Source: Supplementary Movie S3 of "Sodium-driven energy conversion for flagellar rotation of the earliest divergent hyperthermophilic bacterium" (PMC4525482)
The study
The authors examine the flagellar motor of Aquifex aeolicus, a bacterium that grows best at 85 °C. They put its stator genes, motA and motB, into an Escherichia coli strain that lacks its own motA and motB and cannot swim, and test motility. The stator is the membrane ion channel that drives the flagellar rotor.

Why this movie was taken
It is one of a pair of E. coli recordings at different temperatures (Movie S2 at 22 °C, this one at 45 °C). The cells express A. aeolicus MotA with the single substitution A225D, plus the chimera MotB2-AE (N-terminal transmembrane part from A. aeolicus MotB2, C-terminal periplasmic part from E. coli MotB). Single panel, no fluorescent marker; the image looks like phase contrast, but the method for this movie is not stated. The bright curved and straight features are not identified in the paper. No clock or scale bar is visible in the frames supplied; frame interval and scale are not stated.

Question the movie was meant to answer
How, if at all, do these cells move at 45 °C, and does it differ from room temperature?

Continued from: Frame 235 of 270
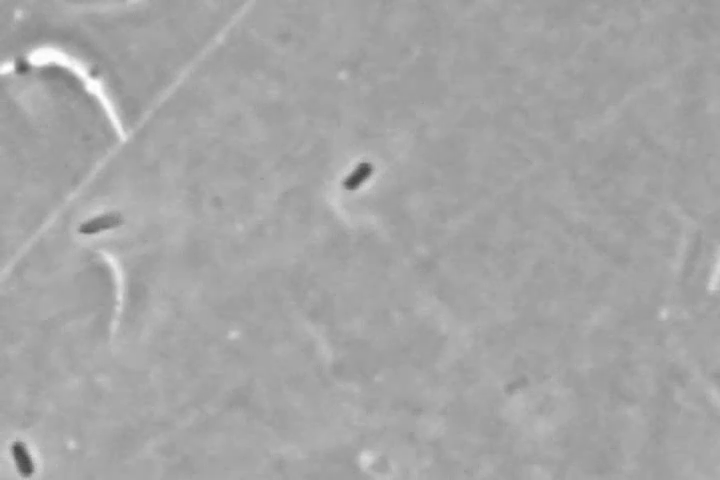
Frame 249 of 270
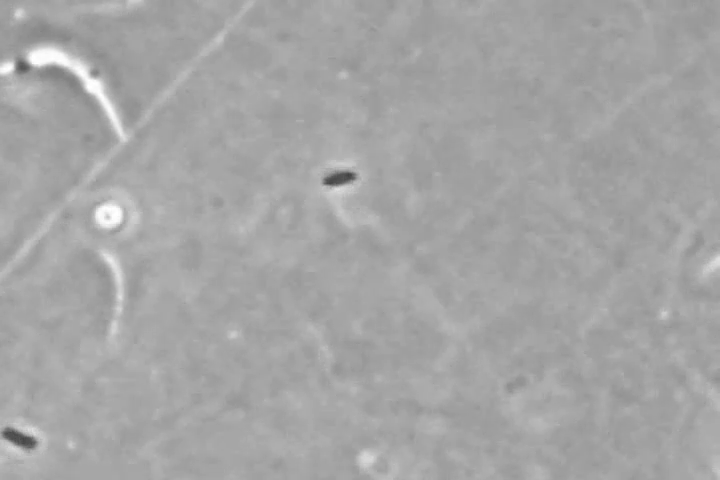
The second newcomer keeps wobbling while creeping forward, so its hybrid stators are probably delivering torque. Its axis rocks between about 25° and 80°, reaching shallow headings three times, five to six frames apart, while its centre advances steadily by about half a body length. Diffusion would rarely combine such recurrence with a steady course. Its path lies nearer the steep headings than the mean, so any thrust is off-axis.

The shorter cell rocks with a regular beat of three frames, through four rounds of 20° to 30°, as its average heading leans further over. It gains about half a body length on a different course, so shared flow explains neither. Such an even rhythm again points to a turning motor, though one sampled this coarsely could be faster than it looks.

The longer cell swings about 45° one way, returns and tips end-on with a bright ring, its centre shifting less than half its length. This suits torque without net thrust, though Brownian turning remains possible. The faint rod stays put, and still no cell makes a fast run.

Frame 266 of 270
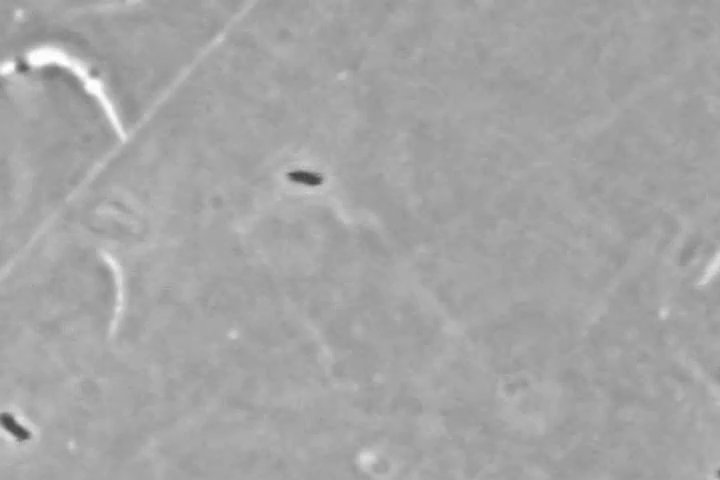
The hybrid stators are probably still driving two of these E. coli cells, and the shorter one's thrust is now better aligned. It gains about one body length in 17 frames, and its path follows its average long axis instead of running across it as before. It does so while rocking by about 35° on an unbroken beat of three frames, dipping at 254, 257, 260, 263 and 266. In swimming E. coli, a wobble tied to forward movement comes from the body turning against its flagella, so torque and thrust are here seen together. At video rate this would be about ten turns per second, like the roughly 10 Hz of running wild-type cells (PMC3917375), but the frame rate is unknown.

The second newcomer alternates between oblique and nearly upright every five to six frames for about three more rounds, creeping a third of a body length on its earlier course. This extended recurrence favours steady motor torque over diffusion, though little becomes thrust.

The longer cell goes out of focus, turns about 90° in five frames, then tips and partly returns without travelling; torque or Brownian turning could do this. Another dense body appears at the opposite edge, too late to follow.

At 45 °C the movie thus supports weak, wobbling motility without fast runs, but the temperature effect needs the 22 °C recording.

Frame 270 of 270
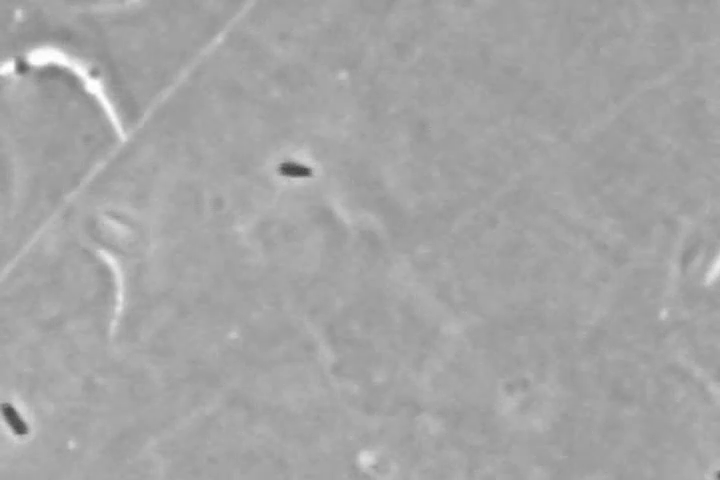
The hybrid stators are probably still turning both tracked cells as the recording ends, again with little useful thrust. The second newcomer completes most of a wobble in four frames: its axis rises from oblique to just past upright, then leans back to a steep slant, while its centre creeps about a fifth of a body length on its earlier course. That continues the recurring motion that favours motor torque over diffusion.

The shorter cell gains about 0.4 body length, and its heading swings about 20° one way, then roughly 40° back, the low point falling three frames after the last one, so its three-frame beat holds to the end. Its path now runs some 30° off the mean heading, so the good alignment I described last time did not persist. The longer cell stays defocused beside the strand, changing little.

The movie therefore ends with weak, off-axis motility at 45 °C and no fast run. Stator-less cells filmed at 45 °C would best exclude Brownian motion; the 22 °C movie must show whether warming helps.

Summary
These E. coli carry their own rotors and flagella but rely on hybrid A. aeolicus/E. coli stators for torque. Ion flow should make MotA drive the rotor while MotB's E. coli periplasmic part holds the stator to the cell wall. Until about frame 68, two cells turned over nearly in place. The shorter one did so regularly, tipping end-on about every eight to nine frames with its axis sweeping in one sense. It then swam slowly along one continuous curve (frames 81 to 270), rocking about every three frames, while its average heading turned some 250° the same way. A longer newcomer, visible from about frame 68, advanced end-first with a steady wobble of about eight frames and left by frame 184. A second newcomer emerged by frame 184 and crept on while wobbling every five to six frames to the end. The original longer cell reoriented both ways near the curved strand and shifted less than two body lengths overall. Much of the torque therefore probably went into turning the body, with only part becoming thrust.

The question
At 45 °C, three of the four cells followed show slow, wobbling, directed movement, best seen in the first newcomer (frames 93 to 150) and the shorter cell (81 to 177). They hold different courses at the same time, which excludes uniform flow. Each wobble keeps its own rhythm over many rounds, which argues strongly against diffusion even without a known frame rate. The longer cell turns without clear propulsion, and no cell makes a fast run. So the hybrid stator probably works, weakly. The companion tethered-cell movie (S4, same stator) supports this: three cells there rotate steadily in one direction throughout.

In the companion 22 °C movie (S2), one of four in-focus cells creeps along with a wobble of five to seven frames, two turn slowly and hardly advance, and one stays put. If both films share frame rate and magnification, the best swimmers at 45 °C move about twice as fast as that cell, though the second newcomer is no faster. Movement therefore differs in degree rather than kind. Lower viscosity in warm medium could contribute, a stator-less control is missing, and a handful of cells cannot establish a temperature effect. Absolute speed cannot be given.

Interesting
1. Each cell has its own wobble rate while advancing: about three, five to six, and eight frames per round. Hybrid torque may drive too few flagella, or bundles may form poorly; confident about the wobble, unsure of its cause. The three-frame beat is near the sampling limit and could be faster. Fluorescently labelled flagella and high-speed imaging would show bundling, and bead assays on single motors would measure torque and count active stators.

2. The shorter cell's course bends in one sense from frame 81 to the end, a tight arc only a few body lengths in radius. Off-axis thrust could cause this, as could swimming near glass, where E. coli follows circular paths (PMC4438609). The curve is clear, but its cause is a guess. Tracking many cells at measured heights above the surface, including a mutant that cannot switch rotation direction, would separate these.

3. One cell turns back and forth without travelling while others creep. Stator number or flagellar number may vary between cells, or the strand may weakly hold this one. Low confidence, because Brownian turning remains possible. Tracking each cell before and after blocking ion flow, with tagged stators and labelled flagella, would test this.

